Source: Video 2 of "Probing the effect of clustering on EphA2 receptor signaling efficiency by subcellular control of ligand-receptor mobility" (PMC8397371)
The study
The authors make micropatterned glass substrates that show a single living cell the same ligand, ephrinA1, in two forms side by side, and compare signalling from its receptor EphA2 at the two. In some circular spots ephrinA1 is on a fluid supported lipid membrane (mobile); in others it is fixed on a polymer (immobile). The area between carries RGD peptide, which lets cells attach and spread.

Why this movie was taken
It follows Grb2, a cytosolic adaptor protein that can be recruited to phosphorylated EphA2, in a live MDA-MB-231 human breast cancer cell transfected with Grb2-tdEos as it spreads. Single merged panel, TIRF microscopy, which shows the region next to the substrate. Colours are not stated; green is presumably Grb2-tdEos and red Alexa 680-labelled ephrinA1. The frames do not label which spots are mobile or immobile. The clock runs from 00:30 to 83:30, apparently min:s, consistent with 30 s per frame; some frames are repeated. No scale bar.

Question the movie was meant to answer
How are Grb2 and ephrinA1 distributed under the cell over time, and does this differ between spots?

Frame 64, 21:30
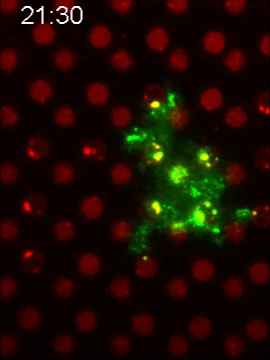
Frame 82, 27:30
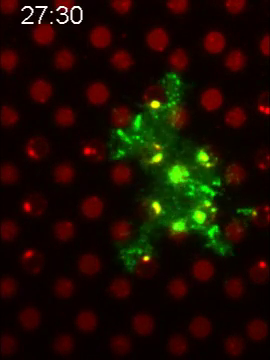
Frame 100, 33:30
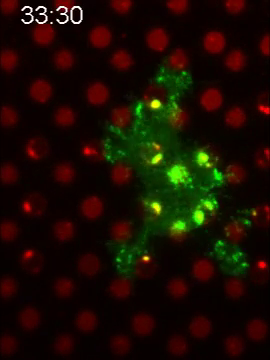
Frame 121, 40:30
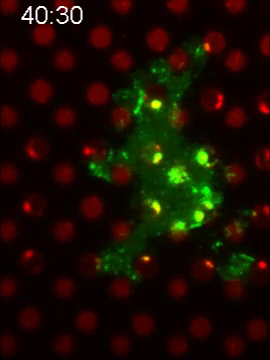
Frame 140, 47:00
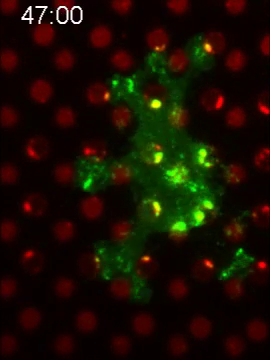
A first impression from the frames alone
The Grb2-to-ephrinA1 balance follows different, sometimes biphasic courses as clusters age. Seen: at the left site the first punctum (about 50:00) is Grb2-rich, turns ephrinA1-dominated by 52:30-55:00, then regains Grb2 by 64:30-75:30. The upper right punctum starts ephrinA1-heavy at 40:30-47:00 and gains Grb2 later, by about 70:00. The older lower left punctum does the reverse, starting with strong Grb2 at 22:00-33:30 and staying ephrinA1-heavy from about 43:00 to the end. Inference: adaptor occupancy is not a simple function of gathered ligand or cluster age. It may reflect an early phosphorylation burst, dilution as ligand arrives, then re-phosphorylation only where the cell expands contact. Membrane contact in TIRF could produce part of this.

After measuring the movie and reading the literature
Grb2 at ephrin clusters loosely follows cell coverage
In one spreading cell, newly touched ephrin clusters show a brief Grb2-rich moment as the cell edge arrives and then diverge, those under the spread cell mostly carrying more Grb2 per ligand than those at its edge, but the cause is untested.

The decisive tests cannot be run here: there is no membrane marker, receptor or phosphorylation signal, and only one cell. What follows is a description with an inferred cause.

When this cell reaches a mobile ephrinA1 corral it gathers the ligand into a spot at the rim, and Grb2 appears there. The reader saw that the two do not stay in step. That is seen in the numbers: left 1.25, 0.40, about 1.5; lower left 1.22, 0.49, 0.79, then about 0.5. One part is wrong. Upper right does not begin ephrin-heavy; it has a short Grb2-rich onset (0.93 at 39:00, 0.32 at 42:00) and follows the left site's course.

An early ratio peak is clear at 8 of 9 new corrals. The stricter test on Grb2 itself passes at 6 of 9. Grb2 arrives within about two minutes and ligand gathers over about five, so a high starting ratio is expected. Plain RGD crossed by the edge shows a similar fractional dip (0.73-0.79 on non-overlapping points, against 0.77; p 0.63-1.0). The peak is brighter at clusters (p 0.0002 or less), so some ligand-dependent recruitment is likely. A phosphorylation burst is neither shown nor excluded.

Later, sites separate by coverage: rho 0.85 for 9 new corrals, 0.70 for 17; 6 of 7 well covered corrals reach about 1.0 or more. This is a broad sorting, not a rule. Corral (157,151) is covered yet falls to 0.43; (86,151) is mostly covered yet 0.02, its ligand having been gathered before this cell arrived. The five partly covered sites show no trend (rho 0.2). Within single sites, Grb2 follows coverage over time at 3 of 9, moderately at 2, and not at 4, lower left among them. So the reader's reverse case, though it sits on the cell boundary, is not explained by coverage over time. Its off-centre Grb2 is shared with other edge sites.

At left and upper right, Grb2 keeps rising while the surrounding green falls. Recruitment or tighter contact could do this. Red and late green clip, so plateau values are approximate.

The source paper shows per-corral Grb2 courses, visibly diverse, in Fig 3C, but analyses maxima and totals. Its pY588 data are from fixed cells. The nearest opened paper, PMC4560775, reports a transient EphA2 response in whole cells. No other movie can repeat this. It is a mostly correct observation of modest interest; adaptor load not simply following ligand or age is supported in this cell, the proposed mechanism is not.

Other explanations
Phosphorylation burst, dephosphorylation, re-phosphorylation (about 20%): fits the biphasic shape and the brighter peak at ligand; against, no larger fractional dip than on RGD; phosphorylation was not imaged live.
Endocytosis or local loss of EphA2 at lower left or (157,151) (about 15%): fits Grb2 loss under or beside a present cell, which coverage fails to explain; (157,151) also loses most of its ephrin. The paper mentions possible endocytosis. Untested.
Membrane proximity in TIRF: not separable. At left, UR and ctr surrounding green falls while cluster Grb2 rises or stays high (rho -0.66 to -0.80), which argues against a uniform brightness change but not against tighter local contact.
Bleaching, clipping, scaling alone (about 5%): opposite courses in the same frames exclude a global cause.
Neighbouring unlabelled cells: ephrin gathers with almost no green at (219,103) and (28,254); unlikely at the three named sites, where ligand gathers as green arrives.
Remaining 5%: other.

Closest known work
PMC8397371 (source, passages opened): same experiment, with per-corral Grb2 courses in Fig 3C; it lacks the ratio against age and the coverage comparison. PMC4560775 (opened at passages): ephrinA1 causes transient EphA2 enrichment at the plasma membrane (peak about 5 min) and a finite response through c-Cbl and ubiquitination; whole cells, soluble ligand, no Grb2, no single clusters. PMC3962377 and PMC9512837 (abstracts only): Grb2-EGFR kinetics on micropatterns; EphA2 phosphorylation against oligomer size. Left as new: only the loose link between coverage and Grb2 per ligand, and the slow late gain at two sites.

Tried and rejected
EphA2-specific early burst: not established (similar fractional dip on RGD; 3 of 9 fail the same-site test), though brighter peaks at ligand keep it possible. Coverage as a continuous rule: rejected (no trend among 5 edge sites; two exceptions; 4 of 9 sites show no within-site link). Off-centre Grb2 as special to lower left: rejected. Cluster Grb2 simply scaling with surrounding green: inconsistent, rho -0.80 to 0.94. Drift and repeated frames: excluded. F-tractin (Video 4) as a contact control: site classes could not be assigned, so not used.

